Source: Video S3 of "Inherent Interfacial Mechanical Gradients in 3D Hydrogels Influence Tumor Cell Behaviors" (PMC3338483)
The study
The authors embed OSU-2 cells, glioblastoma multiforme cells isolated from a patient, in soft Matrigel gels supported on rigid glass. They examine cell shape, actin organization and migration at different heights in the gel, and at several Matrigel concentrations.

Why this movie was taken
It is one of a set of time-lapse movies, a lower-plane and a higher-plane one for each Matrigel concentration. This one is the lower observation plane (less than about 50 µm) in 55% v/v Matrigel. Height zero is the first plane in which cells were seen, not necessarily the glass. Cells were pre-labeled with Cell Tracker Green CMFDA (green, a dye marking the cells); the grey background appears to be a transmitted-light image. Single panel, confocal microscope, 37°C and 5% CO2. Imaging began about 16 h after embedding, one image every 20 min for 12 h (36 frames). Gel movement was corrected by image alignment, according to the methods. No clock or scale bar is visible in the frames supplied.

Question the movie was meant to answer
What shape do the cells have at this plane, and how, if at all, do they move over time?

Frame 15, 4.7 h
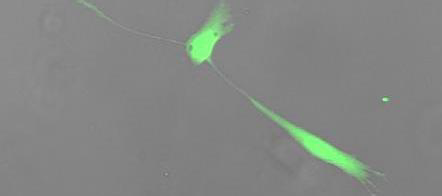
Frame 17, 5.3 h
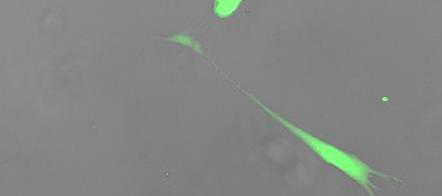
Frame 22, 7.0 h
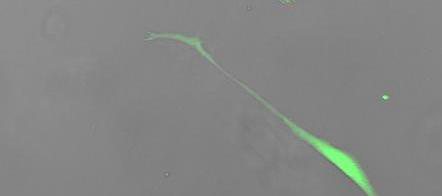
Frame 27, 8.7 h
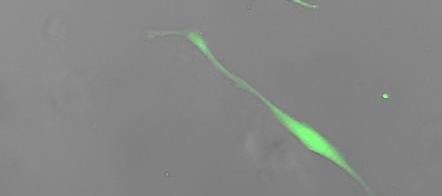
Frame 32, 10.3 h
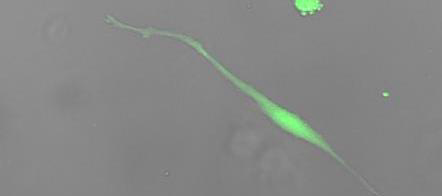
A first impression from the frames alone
The regrown arm follows almost the same curved path, to nearly the same end point, as the process that collapsed 4 h earlier. Seen: at 5.0 h (frame 16) the far strand is curved after being dragged, and it recoils to the bend by 5.3 h. The arms at 6.7-7.0 h lie close to that curve. The successful arm at 9.3-10.0 h traces it again, curve included, and ends near the old far end, while the particle barely moves. Inference: the gel may keep a path memory, such as a channel, aligned or cleaved matrix, deposited ligand, or an adherent retraction fibre too thin to detect. The dragged curve is not a straight line from the body, so simple axial outgrowth does not easily explain it. The earlier notes record the regrowth but not this match.

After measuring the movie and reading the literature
Regrown tumor-cell arm lands near lost arm's line
In one glioblastoma cell, a long rear process was pushed aside by a passing cell and collapsed; two of the five later outgrowths from the same bend lay within a few pixels of the last line the old process had occupied, but image registration is uncertain and no cause was tested.

The tests that matter most could not be run: there is no gel marker in the arm's plane near it, no z-stack, no matrix or membrane label and no inhibitor. One cell and one collapse are available.

What is seen: a glioblastoma cell low in the gel trails a thin process. From about 3.7 h another cell carries its inner part upward, and by 5.3 h the far strand has collapsed to the bend. Five outgrowths from the bend follow. Two go left near the old line, the second being the long arm of 9.3-11.7 h; three go elsewhere or split.

The long arm lies 2.6-3.6 px from the strand of frame 16 raw, and 2.0-3.3 px with particle registration. Only 1-5% of rotations about its base do as well. Several measurements speak against a true retracing. A straight chord does as well in 5 of 10 frames raw, so the matching curve is clear mainly in frame 30. Frame 16 is the displaced position; the earlier line is missed by 10-13 px near the bend, though the unmoved outer stretch agrees to 0.5-2.4 px. The shared end point holds in one frame, against a tip that was already shortening. If the nearest background ring, rather than the particle, marks local gel motion, the arm is 8-12 px off and the match disappears.

What is inferred: the simplest guidance account is that the arm is tied at the bend and follows residue on the outer stretch. Chance direction is equally likely (40% each). A preserved channel along the whole path is disfavoured by the inner mismatch. A leftover fibre is disfavoured: contrast in arm-free frames stays at or below 0.63 grey levels, while a faint trailing fibre in Video S1 gives 1.2-1.7 and the live strand 6-8. None of these causes was tested directly.

None of five other movies repeats the event. In one, S5, a cell body advances near the curve of a retracted process (6.0 px on average; 1.1% of rotations as close), but it ends beside a neighbour.

The paper does not report it in the text read or in Figures 4-7 and S4. The nearest opened work, PMC7190671, shows protrusions and cells following exosome trails in 2D and 3D; respreading along retraction fibres is also known. What remains new is one unlabelled anecdote. Many collapsed processes, imaged in z with membrane and laminin labels and nearby beads, would settle it.

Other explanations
(a) Chance or preferred leftward outgrowth from the bend, about 40%. For: one cell, 2 of 5 excursions left, frame 16 chosen afterwards, straight chords do as well in 5 of 10 frames raw, ring registration removes the match. Against: 1-5% rotation match for the long arm; its curve in f30.
(b) Whole-path channel or aligned matrix, about 10%. For: the outer path agrees. Against: the inner strand slid about 15-22 px in 80 min and the new arm misses its earlier line by 10-13 px; frame 16's position is seen in one sample. It survives only if the gel was displaced with the strand, which no nearby marker can test.
(c) Residual membrane fibre along the frame-16 curve, about 7%. For: frame 17's remnant lies on that curve; Video S1 shows faint trailing fibres. Against: contrast at most 0.63, versus 1.2-1.7 for the S1 trail and 6-8 for the live strand.
(d) Artefact of alignment, about 3% as the whole account: the arms are real, but alignment limits how close the match is.

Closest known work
Nearest: PMC7190671 (opened, passages). HT1080 cells extend protrusions toward and over exosome trails and migrate along them in 2D and 3D collagen (186 cells in 2D). Same kind: outgrowth along what cells leave behind. Different: trails are labelled, and no cell rebuilds its own collapsed arm.
PMC7614879 (opened, passages): daughter cells respread along retraction fibres into the mother's footprint; same idea of re-occupying a former outline, but after mitosis.
PMC8257581 (opened, passages): MDCK cells leave long-lived footprints that guide their later path; whole cells on micropatterns.
PMC10431708 (opened, passages): cancer cells follow membrane tracks left by fibroblasts; two cell types.
PMC12916726 (glioblastoma tumor microtubes): abstract opening only, not opened.
Left as possibly new: one glioma process regrown near its predecessor's displaced line, as an anecdote. Eight title-and-abstract searches gave no such report, which is not proof of absence.

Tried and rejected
Residual fibre: not found in 8 armless frames, single or averaged; red and green gave identical values there, so they are not independent evidence. Pre-drag match: fails for the inner path. Curve retraced: weakened, since chords do as well in half the frames raw. Background rings as registration: mutually inconsistent, but not disproved for this corner. The speck near x=242 could not be tracked (correlations mostly below 0.4). Video S5 as a true repeat: rejected, since a cell body rather than a regrowing process is followed and it nears a neighbour; its rotation test was post hoc on 9 centroids. Not run, because impossible here: MMP inhibition, laminin or membrane label, z-stack, nearby gel beads.

